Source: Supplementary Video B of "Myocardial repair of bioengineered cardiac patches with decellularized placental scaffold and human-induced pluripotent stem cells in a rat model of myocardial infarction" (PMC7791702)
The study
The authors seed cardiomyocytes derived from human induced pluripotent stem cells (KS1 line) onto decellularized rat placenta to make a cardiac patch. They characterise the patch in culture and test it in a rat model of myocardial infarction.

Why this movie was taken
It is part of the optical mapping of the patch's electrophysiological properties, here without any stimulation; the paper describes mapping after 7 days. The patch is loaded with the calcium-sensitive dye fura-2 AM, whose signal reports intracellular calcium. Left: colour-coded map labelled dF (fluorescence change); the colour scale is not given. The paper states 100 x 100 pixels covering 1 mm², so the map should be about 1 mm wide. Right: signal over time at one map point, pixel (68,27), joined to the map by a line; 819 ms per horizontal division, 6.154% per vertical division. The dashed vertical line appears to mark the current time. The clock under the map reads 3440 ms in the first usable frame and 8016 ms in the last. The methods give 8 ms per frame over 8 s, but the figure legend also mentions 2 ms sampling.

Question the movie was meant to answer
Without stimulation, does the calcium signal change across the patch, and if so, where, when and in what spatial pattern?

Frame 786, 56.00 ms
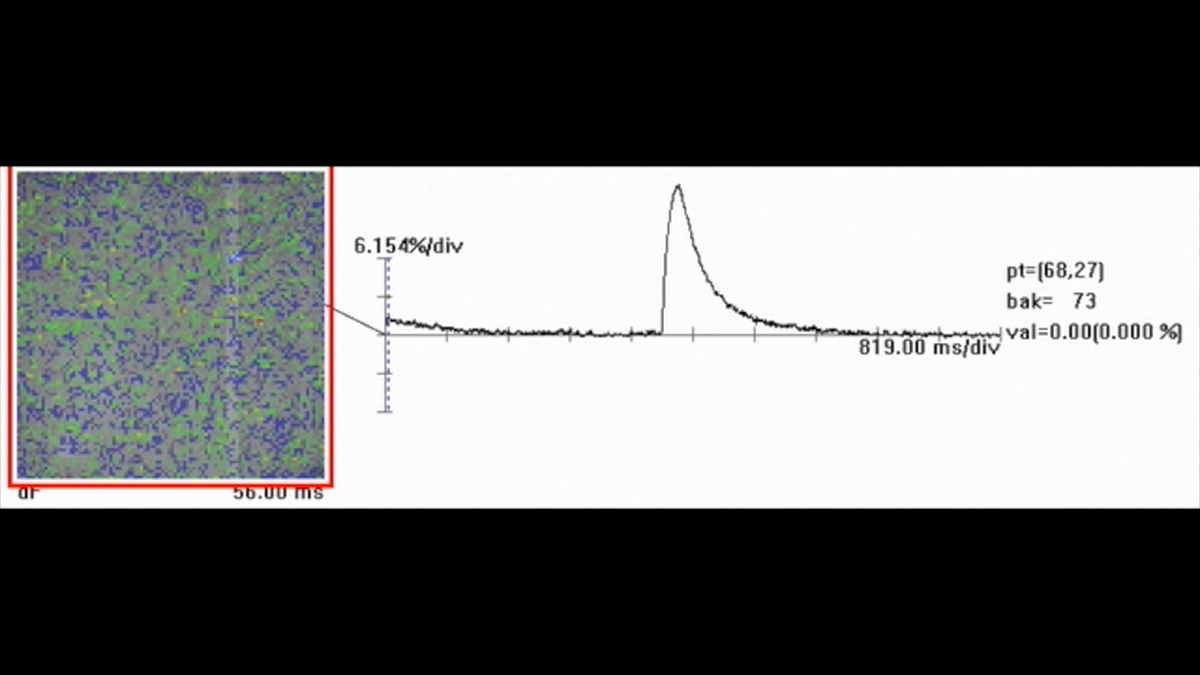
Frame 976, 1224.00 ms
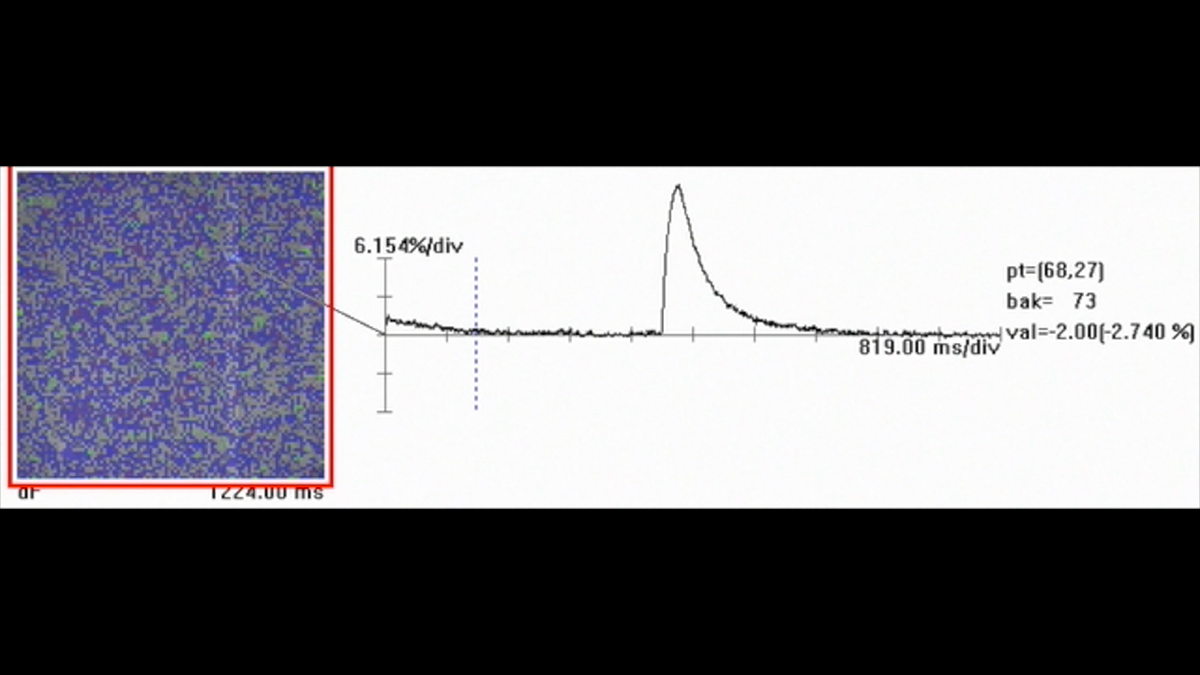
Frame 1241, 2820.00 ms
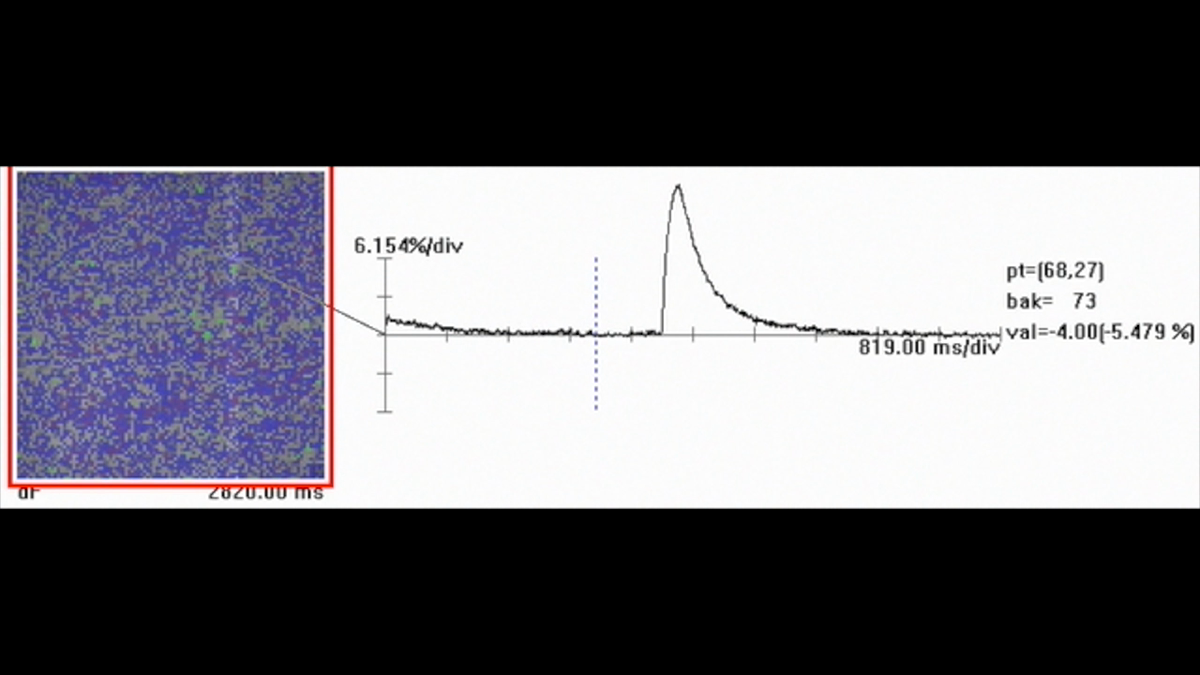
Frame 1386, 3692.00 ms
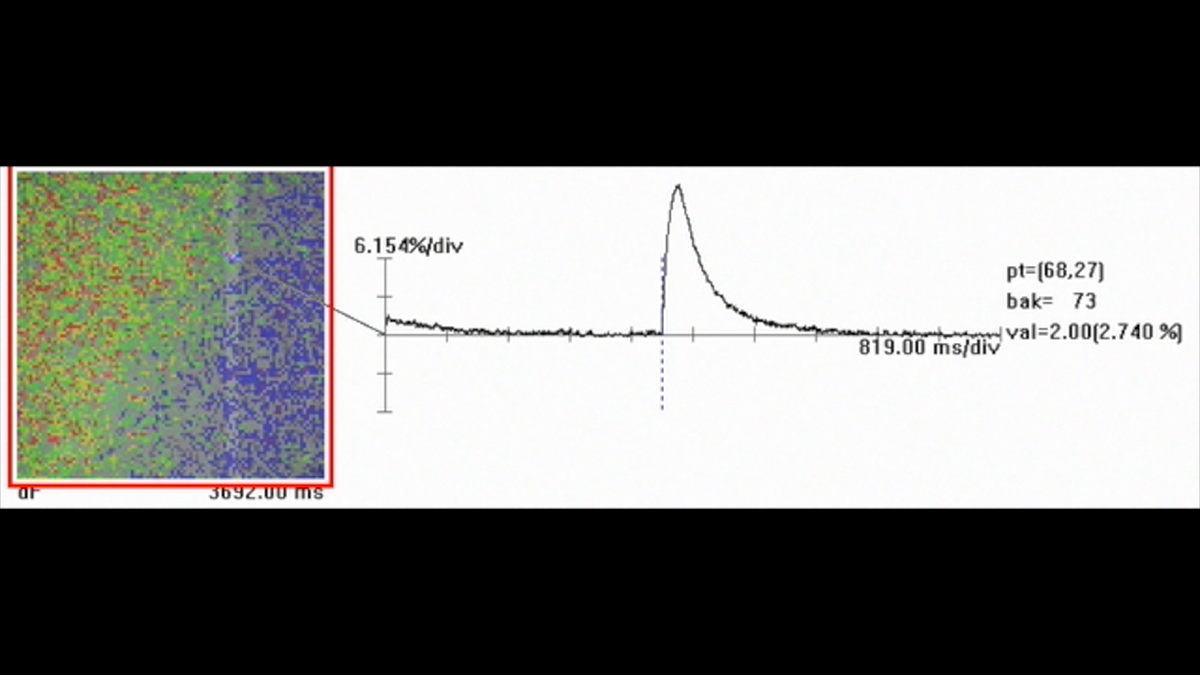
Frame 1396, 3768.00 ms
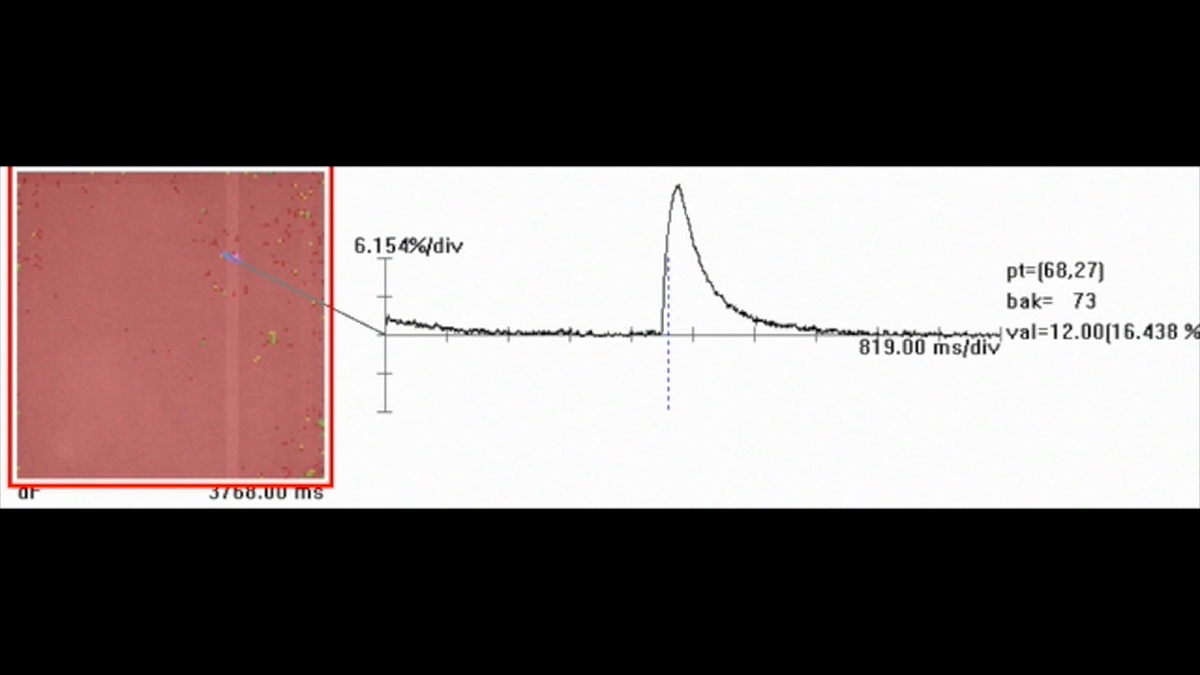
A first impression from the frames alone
Unstimulated beat crosses as an oblique left-to-right wave, apparently slowly. Seen: the tissue is quiet at 3620-3660 ms. At 3692 ms the left two-thirds is active, strongest at the left, with the right margin at rest; nearly everything is high by 3768 ms. The front is farther along above than below. Inference: a crossing of about 30-50 ms gives roughly 20-35 mm/s apparent speed. That is low for iPSC-cardiomyocyte sheets and fits immature or sparse coupling on the matrix. The direction rests mainly on one map time.

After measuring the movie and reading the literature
Slow oblique calcium wave; paper already reports it
The one unstimulated beat in this movie crosses the patch from left to right, probably at about 2-3 cm/s if the field is 1 mm wide; the authors already report slow wave conduction in these patches (1.46 cm/s).

What cannot be tested comes first. Why conduction is slow, and whether the direction is typical, cannot be learned here: there is one unstimulated beat (1 of 1), its front was caught at one clock time, and the 1 mm scale is taken from the paper. I found no connexin or voltage data in what I read.

What is seen is a travelling calcium upstroke. The movie replays one recording nearly twice, so both passes sample the same beat: quiet at 3660 ms, graded at 3692, nearly complete at 3736 with the right edge lagging, complete at 3768. The horizontal gradient at 3692 is over twenty times that of 11 control maps, and decay amplitude is equal on both sides. This is the refutation test that the first reader set, and the wave passes it. The front leads above. The raw vertical slope alone would not prove this, as decay maps have slopes of similar size, but theirs run the other way and normalising keeps the tilt.

The speed is less secure. Fits using the plotted trace give 10-21 mm/s depending on mask and model. The map disagrees with that trace, rising earlier. A comparison needing no trace says the right edge at 3736 already exceeds what the left edge had at 3692, so the lag is under 44 ms and the speed above about 19 mm/s (a check values). The first reader's 20-35 mm/s is plausible; the upper limit is open.

With isoprenaline a front appears in 10 of 10 upstrokes, always toward the upper right, stepping 0.5-0.65 mm per 20 ms on the three beats checked. None travels as in the unstimulated beat. This speaks against a camera artefact; it does not show a moved pacemaker, because the field match failed.

The paper already reports the finding: linear conduction at 1.46 cm/s citing this video, and 2.86 cm/s with isoprenaline. My bracket for this beat lies somewhat above the first figure, and my isoprenaline estimate is near the second. By eye, the isochronal map of Fig. 1c resembles the isoprenaline movie and not this one; it may be another patch.

The nearest other paper I opened reports slow conduction in bioprinted patches, blamed on immaturity; one table lists 7.9-10.7 cm/s for other such cells. Slow coupling on the placental matrix is a fair inference, and patchy troponin agrees, but it is untested. The wave is real, ordinary, and the paper's own.

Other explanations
1. Amplitude or dye gradient rather than delay: about 2%. Against: equal decay amplitude left and right, near-uniform red by 3768 ms. 2. Camera readout or display artefact: about 2%. Against: other direction in 10 of 10 upstrokes of Video C, flat horizontal slope in 11 control maps. Repeated frames and replay are real but make no gradient. 3. Field not 1 mm, so that the speed scales up or down: about 10%. For the stated scale: x10 objective and the 500 um bar in Fig. 1c; not independently tested. 4. Wave partly crossing in depth, which would raise apparent surface speed: cannot be tested. 5. Diffusive intracellular calcium wave: about 1%; such waves run well below 1 mm/s (established knowledge). Rival causes of slowness (fibrous gaps, temperature, poor sodium current, dye effects) are not separable from immature coupling here.

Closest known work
PMC7791702 (source, opened): same recording; already reports linear, slow conduction. Left as new: only the left-to-right, slightly downward direction of this one beat and its mismatch with Fig. 1c. PMC5496874 (opened): bioprinted hiPSC-CM patches, relatively slow conduction attributed to immaturity; paced, voltage dye, other construct, numeric speed not read. PMC9950567 (opened, table passages): hiPSC-CM speeds of 7.9-10.7 cm/s in the rows read; other cells, culture and method. PMC4452796 (opened, passages): neonatal rat monolayers with several initiation sites, whose number isoproterenol can reduce; other species. PMC10487143, PMC10189447, PMC7031392 (opened, passages): no comparable speed found in what I read.

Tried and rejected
My first statement of a close speed (18-27 mm/s) was too confident: with another mask, normalisation or a forward model the same frame gives 10-18.5 mm/s, and the bootstraps (18-27 and 10.7-11.9) do not overlap, so they measure noise and not method error. Same-field correlation of 0.99 was probably a mask-edge and sensor-pattern artefact; 0.31 after correction. Interpolated maps of Video C are stepped because colour saturates in one 20 ms step. Its plane fits give 23-29 mm/s on 3 beats; front steps give 0.5-0.65 mm per 20 ms before leaving the field, 0.4-0.5 where truncated. One early frame (2141) in the ten-upstroke scan had no front and gave an angle of 113 degrees; it was not used for direction. Cursor timing is only good to about 10 ms. The digitised trace has a false dip near 4100 ms.

